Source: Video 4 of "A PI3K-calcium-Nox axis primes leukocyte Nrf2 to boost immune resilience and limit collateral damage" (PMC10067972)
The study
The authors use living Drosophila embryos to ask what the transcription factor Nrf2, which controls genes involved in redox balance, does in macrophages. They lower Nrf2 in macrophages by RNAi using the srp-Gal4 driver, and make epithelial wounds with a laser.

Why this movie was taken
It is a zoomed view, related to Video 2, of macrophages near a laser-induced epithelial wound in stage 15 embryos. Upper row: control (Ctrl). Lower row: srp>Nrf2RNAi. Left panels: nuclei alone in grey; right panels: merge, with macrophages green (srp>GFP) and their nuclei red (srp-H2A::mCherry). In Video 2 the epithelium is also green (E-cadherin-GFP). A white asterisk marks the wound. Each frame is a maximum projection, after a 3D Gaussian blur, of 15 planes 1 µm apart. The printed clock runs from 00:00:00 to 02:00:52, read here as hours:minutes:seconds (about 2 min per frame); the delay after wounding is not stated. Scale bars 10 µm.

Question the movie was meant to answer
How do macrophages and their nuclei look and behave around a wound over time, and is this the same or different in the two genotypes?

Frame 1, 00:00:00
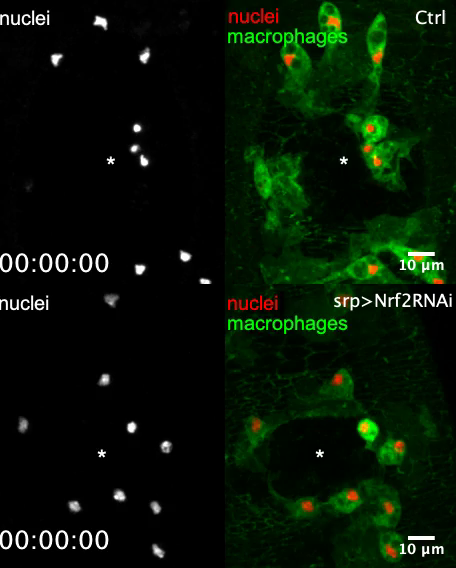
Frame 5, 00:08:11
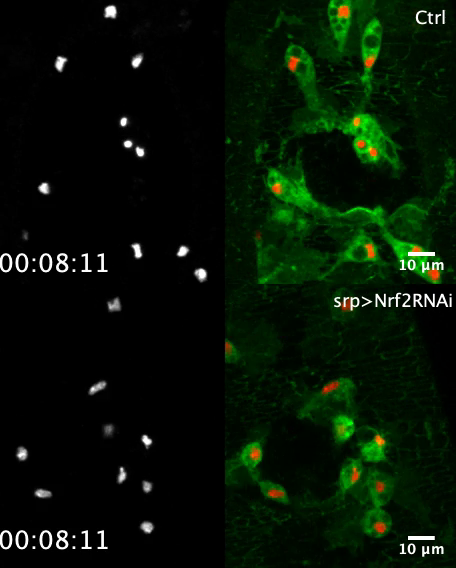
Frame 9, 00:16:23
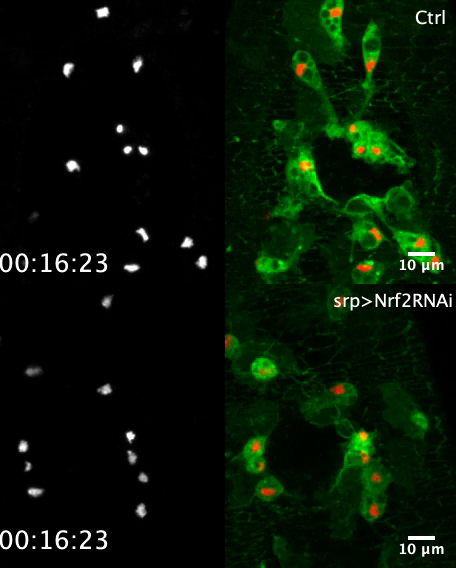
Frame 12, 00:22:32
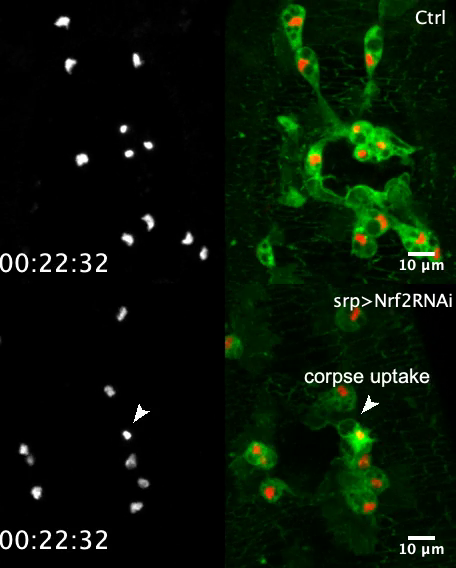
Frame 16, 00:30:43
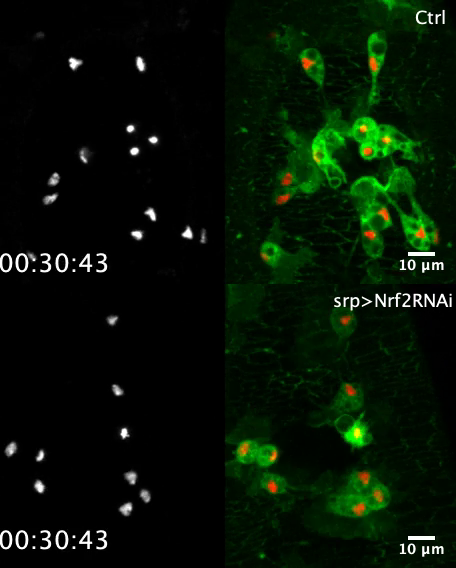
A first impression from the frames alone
The cell's nuclear compaction and GFP brightening overlap with cup formation, so decline may begin before the corpse could poison it. Frames: while the thin membrane hook closes into a ring (about frames 5-9), the body contracts, GFP rises and the nucleus becomes smaller and lobed. Fragmentation follows about 25 minutes after closure. Uptake therefore precedes fragmentation but not clearly the first visible decline. Inference: the cell may already be distressed when it eats, perhaps from wound oxidants, rather than dying because of the corpse. Simple contraction would also brighten GFP in a projection. The order matters for any claim that corpse uptake causes death.

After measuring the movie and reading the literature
Early signs in dying macrophage match surviving neighbours
In the single fly macrophage that died after engulfing something at a wound, the changes visible before the engulfing cup closed were no larger than those in neighbours not seen to die, so they are not evidence that its decline began before its meal.

The tests this idea really needs, redox and caspase state and nuclear volume in many cells aligned to cup closure, cannot be run here. The one that can be run, comparing the dying cell with its neighbours before closure, came out against it.

One Nrf2-depleted macrophage, in one embryo, engulfs something at the wound edge and later breaks up its nucleus. The first reader saw nuclear compaction and GFP brightening while the cup was still forming and asked whether the cell was failing before the meal could harm it.

The overlap is partly there. A membrane arc appears at frame 3, is an open hook at frames 6-8 and a stable ring at frames 9-11, later than the reader thought. GFP rises from the start, and the nucleus is stretched or lobed at frames 4, 7 and 8. But the body does not contract lastingly, and nuclear area returns to baseline at frame 8 before falling durably at frames 9-10, as the ring closes. The first nuclear satellite is seen at frame 18, about 15 minutes later.

More important, the early signs are not specific. While the cup was open the dying nucleus shrank 8%; 3 of 5 tracked RNAi neighbours shrank as much or more. Its nucleus and GFP brightened 21-22%; one neighbour brightened 36-37%. None of the five was seen to fragment while tracked, two of them to the end. Even at frames 10-17, its 23% shrinkage is equalled by an RNAi neighbour that kept an intact nucleus to frame 60 and by a control nucleus. Only the later GFP rise (+77%, clipped) and the break-up itself stand out. In its favour, the dying cell has the brightest RNAi nucleus in 12 of 12 frames from 5 to 16, so an early start cannot be excluded.

Order would not settle cause in any case. The paper shows ROS at nascent phagosomes, so harm might begin at an open cup. Other RNAi macrophages here carry large vacuoles and keep intact nuclei, so uptake is not sufficient. Nrf2 knockdown raises ROS and DNA damage without wounds but not cleaved caspase-3. Vulnerability, wound oxidants, laser injury and cargo all remain possible.

The paper already reports the event, fragmentation after uptake, as occasional. Video 2 is the same embryo, so there is no replicate. What remains is a modest timing note: distinctive change in this one cell accompanies or follows cup closure, and earlier change is within what its neighbours show.

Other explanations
1) Cell already failing before it ate (reader's inference), about 12%. For: continuous GFP rise from frame 1; Nrf2-RNAi macrophages have more ROS, 8-oxo-dG and gammaH2AvD unwounded (Fig. 2 C-E; Fig. S1 D-H, J). Against: the early markers do not separate it from survivors; unwounded cleaved caspase-3 and cell number are normal (Fig. 5 B-C).
2) Toxicity starting at the open cup, or from the cargo after closure (authors' view), about 15%. For: order cup, closure, fragments; ROS at nascent phagosomes at pseudopod tips (Fig. 1 E), so early change would not exonerate the meal. Against: other RNAi macrophages in the same embryo fill with large vacuoles and keep an intact nucleus (e.g. the lower-left cell at frame 60), so uptake is not sufficient; the number that ate at the wound was not counted.
3) Laser injury to a wound-edge cell, about 5%: no pre-wound frame; cannot be tested.
4) Pure depth, clipping or display artefact for the late GFP rise, about 3%: RNAi background is flat (15-19) and Video 2 agrees, but it is not independent.
Percentages are judgements.

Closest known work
Nearest: PMC10067972 (source, opened): same cell, same uptake-then-fragmentation event. Left as new here: only the frame-by-frame timing (cup closure 9-11, first fragment 18) and the finding that pre-closure changes are within neighbour range.
PMC11392819 (opened, passages): fly wound macrophages struggle with ferroptotic cells (frustrated phagocytosis); same setting, passages read concern the target's death, not the macrophage's.
PMC6868510 (opened, passages): wound ROS and Nrf2/Gadd45 protection in the epithelium; not macrophage death.
PMC7612538 (opened only as a keyword search, no match): live tracking of corpse clearance in fly embryos.
PMC4912690, PMC8868099, PMC2726936: not opened, search abstracts only. Condensation before nuclear fragmentation is established textbook apoptosis.

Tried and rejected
My first draft said no other cell's GFP followed the dying cell; wrong. The left RNAi cell rose 99 to 135 to 147, and control-cluster GFP rose too (brightest 500 px 211 to 246 by frame 40), with no fragmentation. Part of the left cell's rise may be overlap with a second cell from about frame 8, but its nuclear mean was already 146 versus 108 (fixed threshold) at frames 5-6.
Nearest-neighbour tracks jumped between cells; replaced by assignment tracking, which finds the known dying nucleus (66 to 39 px), but some track ends may include swaps. The round bright RNAi cell was not tracked automatically; followed by eye to frame 12. Ring coverage at frames 3-4 is inflated by touching bright cells. Automated fragment counts are unstable; onset read by eye. Redox, caspase and volume tests cannot be run on this movie.

